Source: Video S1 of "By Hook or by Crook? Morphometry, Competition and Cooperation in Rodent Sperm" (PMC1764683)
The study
The authors compare the shape and curvature of the apical hook, a projection on the sperm head, across 37 murine rodent species and relate it to relative testis mass, an indicator of sperm competition. Earlier work in the European woodmouse had described hooked sperm joining into 'trains'. The authors also watch live sperm of two species with intermediate hook curvature, the Norway rat and the house mouse.

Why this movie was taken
It belongs to the in vitro assay in Norway rat (Rattus norvegicus). Males were killed and sperm from the caudal end of the epididymis were released into in vitro fertilisation medium at 37°C. Both captive-bred and wild-caught rats were used; which one is filmed is not stated. No stain or fluorescent marker is described; the image appears to be dark field (sperm bright on black), as stated for the paper's still frame of rat sperm. Single panel; no clock or scale bar; frame interval and magnification not given.

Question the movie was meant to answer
How do rat sperm swim after release, singly or in association with one another, and how do they move?

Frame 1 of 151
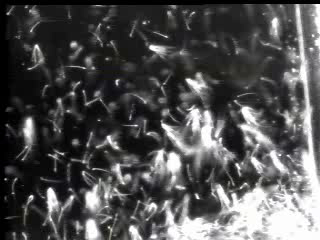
Rat sperm mature and are stored at high density, largely immotile, in the caudal epididymis; release into warm medium normally activates them. Each has a hooked head and a very long flagellum, whose dynein motors, fuelled by ATP, slide microtubules past one another to make the bending wave that drives the cell. The assay asks whether these cells swim alone or join others, as hooked woodmouse sperm do in trains, and how any group moves.

Here the sperm have already dispersed into the medium around a dense mass, probably the released epididymal contents, and they exist in two states. Many are single, seen as thin, straight or curved filaments. Others lie in compact bundles, several with a narrow, bright end and a frayed fan of filaments behind, as expected if heads are gathered in front and flagella trail. Because unstained cells show by scattered light, the bundles' brightness fits many cells packed side by side, though defocus also broadens some. Many narrow ends point away from the mass, hinting at outward swimming.

A single frame cannot separate cooperating groups from sperm merely stuck together or not yet dispersed; coordinated forward movement would favour the first. Individual hooks are not resolved, so how the cells attach remains open.

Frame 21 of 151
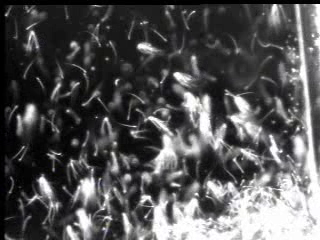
The bundles are swimming as units: across the field they advance narrow end first, by roughly half a bundle length, with their frayed ends trailing. This confirms the outward swimming suggested earlier and makes passive clumping of inert cells unlikely, since flagella beating in random directions would largely cancel. Most of the sperm in each bundle must therefore point and push the same way.

Bulk flow is a poor explanation, because several single sperm among the bundles hardly change place, and bundles head in somewhat different directions, mostly away from the dense mass. Those singles may be weakly motile or stuck to the glass, so they are no fair test of whether grouping raises speed.

Near the mass, two neighbouring bundles converge until they appear as one apex with a shared fan of flagella. They may have joined, perhaps drawn together by the flow each generates, but overlap at different depths would look similar. The attachment at the heads remains unresolved.

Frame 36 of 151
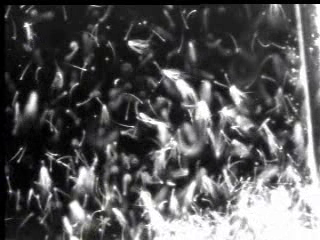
The bundles keep travelling outward, probably by steady beating of their many flagella, but they do not keep equal pace. One moves roughly twice as far as the group ahead of it and closes on it until they nearly form a line. Size alone does not set pace, because a small two-legged group, probably only a few cells, travels as far over the interval as the large bundle farthest from the glass. How well flagella are aligned, how vigorously they beat, and drag near the glass could all contribute.

The earlier suggested merger near the mass now looks weaker: a compact bundle moves ahead while a loose spray of filaments lags behind, so the apparent join was probably overlap or loose contact.

Elsewhere, the two-legged group runs into a single sperm lying across its path, and its legs draw together into one narrow shaft. Its flagella may be aligning through the fluid between them, although rotation of the group could give the same view. The crossing sperm stays transverse, so there is no sign yet that it has been recruited.

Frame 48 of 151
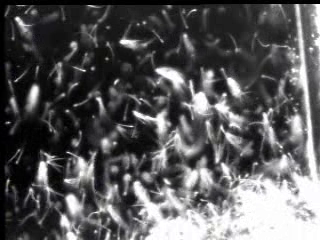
The bundles are still swimming outward, and their unequal speeds now bring groups into contact. The fast bundle catches the group ahead, and the two become one continuous, curved bundle that keeps moving tip first. The follower probably slid into the leader's trailing flagella, where fluid coupling or head adhesion could hold it. Overlap at different depths remains possible, because the earlier apparent merger near the mass came apart.

Contact does not always bring alignment. Out in the medium, well away from the mass and the glass, a bundle reaches sperm lying across its path, and those cells now splay from beside its tip at odd angles. The bundle slows a little but keeps moving, so they add drag at most, while one thin sperm from its tip edges past them bright end first. Among the central bundles, a V-shaped group lengthens slightly: its arms extend outward while its apex creeps toward the mass. Its sperm may be pushing in opposite directions and cancelling each other, although separate cells sliding past one another would look the same. Common orientation therefore seems as important for progress as group size.

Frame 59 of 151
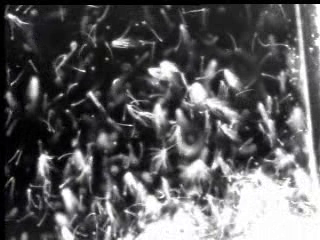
The bundles keep swimming outward tip first, but their membership changes as they go. The caught-up pair stays together and still advances, yet its smooth curve has become two lobes, a forked front and a rounded one behind. The follower may be sliding past the leader rather than locking on, so the earlier idea of one merged bundle is now weaker.

The V-shaped group has lost its apex and its arms no longer meet. Separate cells sliding past one another, or moving out of focus, now explain it better than a joined group pushing against itself.

Elsewhere groups still gather. Two neighbours beside the mass close into one blunt front with a common fan of flagella, and loose sperm behind the bright central bundle draw into a long, aligned bundle touching it. Shared flow and steric alignment could do this without firm head attachment. Overlap in depth remains possible, and the hooks' part is still unseen.

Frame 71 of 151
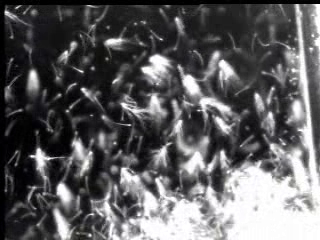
The bundles keep swimming outward tip first, but several groups now separate, so their cohesion looks dynamic and, in places, weak. The caught-up pair lies nearly abreast: the rounded follower has drawn alongside the forked leader, each trailing its own flagella, which supports sliding past rather than locking on. The bright central bundle also becomes narrower and begins to pull away from the aligned group behind it, so that contact was probably not a firm attachment.

Beside the mass, the blunt front I read as two groups joining has become notched with a distinct tip, which weakens that reading. Toward the glass edge, an elongated group resolves into two compact bundles in file. Unequal thrust could shear such loosely held groups apart, though rotation or depth could also expose gaps. Conversely, a loose spray comes to share the apex of a neighbouring bundle, possibly joining it.

The bundle that met crossing sperm keeps advancing at only slightly below its earlier pace, while those cells stay where it met them, so its joint thrust carries it through. The thin single sperm ahead of its tip swims somewhat faster than the bundle and draws away from it.

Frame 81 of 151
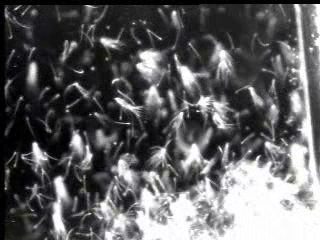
The bundles still swim outward tip first, but uneven thrust keeps reshaping them. The bright central bundle pulls farther ahead of the aligned group behind it. That group then comes apart: its front opens into a star-shaped tuft, separate from the cells behind. Once heads or shafts diverge, their flagella push in different directions, so the group probably loses net thrust, although rotation toward the viewer could also look like a tuft.

The thin single sperm leaves the tip of the bundle that met crossing cells and swims clear, now covering more than twice the bundle's distance, so joining a group does not always mean going faster. The bundle's own tip also projects beyond the crossing sperm, one of which swims off sideways as a bent loop instead of turning to follow. Near the glass, a front bundle meets a single sperm that now arches from its tip.

Beside the mass, the notched front has become one pointed apex, through realignment or one group overtaking another. Dark gaps widen within the mass, suggesting the packed sperm are loosening into the medium, by swimming, dilution or both.

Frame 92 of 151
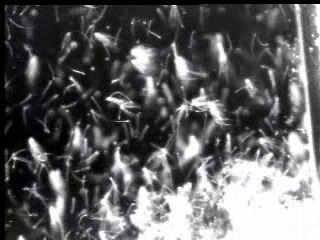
The bundles still swim outward tip first, and the balance now shifts toward regrouping, so contact seems reversible rather than fixed. The group that had opened into a tuft is caught by the cells behind it, and they again form one continuous, bent bundle. Its opening was therefore not a lasting break, though the tuft's splayed cells still hardly advance. The notch between the forked leader and its follower also shrinks as the pair swims on, suggesting side-by-side packing, although rotation could hide the gap. Toward the glass edge, a frayed bundle narrows to a shaft, as expected if its flagella align; turning could look similar.

The bundle passing through crossing sperm keeps its steady pace, and most of those cells now lie around its rear while the looped one moves off to the side, so meeting a group did not recruit them. The single sperm that left its tip is still well ahead.

Beside the mass, the pointed group leaves its flanking cells and becomes compact, while a neighbouring group also gains a pointed apex. Filaments now show in the mass's widening gaps, consistent with continued loosening. The hooks' role remains unresolved.

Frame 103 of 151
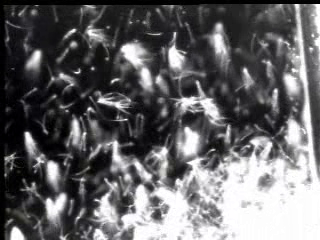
The sperm groups keep swimming outward tip first, and the cells that share a heading are separating from those that do not. A slender, pointed shaft pushes steadily out of the bent group that had regrouped around the tuft, while the splayed cells it came through stay nearly still. Aligned sperm probably pass through cells whose thrust cancels, so the regrouping I described looks less complete than I suggested. A bundle passing at another depth could look the same.

Far from the mass, a broad, blunt bundle narrows to one apex with a trailing fan, consistent with tighter head packing or with rotation. Near the left edge, two groups in file part, and the rear one now shows two tips, as if two bundles had only been lying together. The bundle that met crossing sperm swims on at the same pace, and its tip is now far beyond them while they stay behind at its rear, so it passed through without recruiting them.

At the mass, dense patches open into a looser network of filaments as more sperm disperse, though the pointed group at its edge splays. Position and shape alone still cannot show whether the hooks hold cells together.

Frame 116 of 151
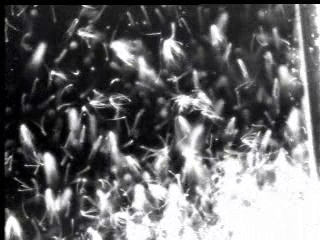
The sperm groups keep swimming outward tip first, but two now divide from the front, as if each were made of separately steering subgroups. Just clear of the mass, a compact bundle with a slight notch opens steadily into a V. Its two pointed arms diverge while their rears still overlap, so their flagella probably push along different headings. Near the left edge, the two-tipped group also forks more deeply. Rotation could widen the view, but the steady opening favours real divergence, so compactness alone does not show that cells are locked together.

Elsewhere contact forms: a small neighbour closes on the rear of a central bundle, and they come to share one trailing fan, through joining or overlap. The bundle carrying a single sperm at its tip still advances, although its rear splays into distinct filaments. The slender shaft also creeps ahead of the nearly stationary tuft, supporting passage through poorly aligned cells. How the heads are held remains unseen.

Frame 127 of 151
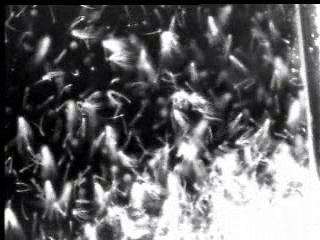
The sperm groups keep swimming outward tip first, and headings within a group now decide whether it splits or gathers. In the V-shaped bundle just clear of the mass, the two arms move farther apart and draw ahead of the bright knot where their rears met, strengthening the view that it held separately steering subgroups. Near the left edge, the forked group also opens a clear gap between its tips, though its rears still touch.

Gathering happens at the edge of the mass on the glass side: a narrow bundle pushes out, and the looped, splayed filaments beside it progressively stretch alongside until they share its apex and trailing fan. Flow and crowding probably align them, but overlap in depth could look similar, and the hooks stay unresolved.

The slender shaft now swims clear of the tuft, which hardly moves, so passage through poorly aligned cells is well supported. Gaps keep widening within the mass, consistent with continued dispersal.

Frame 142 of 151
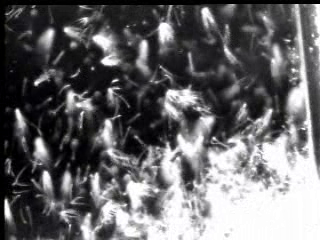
The sperm groups keep swimming outward tip first, and they now divide mainly by their rears letting go. The forked group near the left edge has become two bundles, each with its own trailing flagella. Their tips stay about as far apart while the rears open, so the two now swim nearly parallel, which fits independent groups whose flagella had been the last link. Far from the mass, the pair that had lain abreast also parts, as a dark gap opens between its two lobes, so the side-by-side packing I suggested was not lasting. If the lobes kept their sides while pressed together, the one now ahead is the former follower, which has overtaken the leader.

Just clear of the mass, the two arms of the V press into the splayed, arched sperm ahead, which advance only slightly. The bright knot behind them develops two tips of its own, probably because fresh bundles are emerging through it, although overlap in depth could look similar.

Beside the glass, the newly gathered bundle moves ahead and narrows, leaving some filaments loose behind, so recruitment was only partial. The mass keeps loosening there; head attachment remains unseen.

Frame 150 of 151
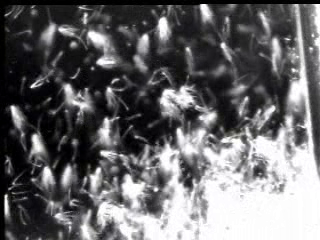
The sperm groups still swim outward tip first, and their loose hold keeps showing where they meet resistance. Ahead of the mass, the V's two arms have pressed into the splayed sperm, and the tangle now breaks into separate frayed clumps with little net advance, probably because its flagella push against one another. A dark gap opens behind the right arm, while the two tips of the knot edge forward on their own, supporting fresh bundles emerging there.

The two lobes of the old abreast pair both swim on at similar pace but on different headings, so the gap between them lasts and they now behave as separate groups joined at most by a few trailing flagella. The gathered bundle beside the glass grows a second prong, making its recruitment look weaker still. Conversely, a frayed group far from the mass tightens to a point, through alignment or rotation.

New pointed groups appear at the mass edge as its gaps widen. The movie thus shows sperm travelling in groups that form and break apart, but not whether hooks join them. Nor does it show that grouping raises speed: one single sperm and one small group kept up with or outran large bundles.

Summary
Rat sperm released from the caudal epididymis swim out of a dense mass in compact bundles. Each flagellum beats by dynein-driven sliding of microtubules, and a bundle advances when most of its cells point and push the same way. The frame interval is not given and many frames repeat the one before, so frame numbers are only a rough clock. Bundles and singles are already present at frame 1, and by frame 21 the bundles advance narrow end first, trailing frayed flagella, while several singles nearby hardly move. Unequal speeds bring groups together: a fast bundle catches another by frame 48, lies abreast of it by 71 and is separate again by 142. Poorly aligned sperm make little progress: a splayed tuft creeps at about half the pace of free bundles or less while an aligned shaft passes through it (103–127). One bundle meets sperm lying across its path, slows only a little and swims on without recruiting them (36–103), while a single sperm from its tip outpaces it and swims clear (48–81). One bundle opens into a V by 116, and a forked group becomes two bundles by 142. Meanwhile the mass spreads into the field, gaps open within it, and new groups emerge at its edge up to frame 150.

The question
The movie answers this partly. It clearly shows that, after release, rat sperm occur both singly and in groups, and that many groups swim as units, tip first and mostly away from the mass (1–21, continuing to 150). It also shows groups meeting and separating (48, 71, 116, 142), although overlap at different depths makes individual joinings uncertain. How the cells are held together is not shown: heads and hooks are unresolved, so hook linkage, sticky surfaces and fluid coupling all remain possible. Nor does the movie show that grouping raises speed. Many singles are nearly still and may be weak or stuck, but one single outran the bundle it left (48–81), and a group of perhaps a few cells kept pace with large bundles (21–36). These are isolated cases without scale or frame interval, so they do not give a fair average for either state.

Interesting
1. Groups divide into smaller bundles that keep swimming (116–142). Groups may be built from aligned subunits held by weak, reversible contact. I am fairly confident of the division and unsure of the cause. In the mouse uterus, sperm beating along the wall also rearrange into clusters pointing one way (PMC11584178). High-speed, high-magnification imaging with labelled heads, repeated in viscous medium, could separate adhesion from fluid coupling.

2. Splayed groups slow down while aligned ones advance, and a single or small group can match or beat a large bundle (21–150). Alignment, rather than cell number alone, may set net thrust. In deer mice, large aggregates lose velocity because their geometry makes sperm swim against one another (PMC4123693). Confidence is moderate, since slow cells could be damaged or stuck. Tracking in three dimensions, with cell counts, angles and a viability dye, would test it.

3. Most bundles share an outward heading, and the mass edge itself spreads into the field (1–150). Crowding could align sperm as they leave, or slow spreading of the mass could carry some along. The pattern is clear, but its cause is not. Tracer beads would measure flow, immotile sperm would show passive spreading, and diluted or differently shaped releases would test crowding.

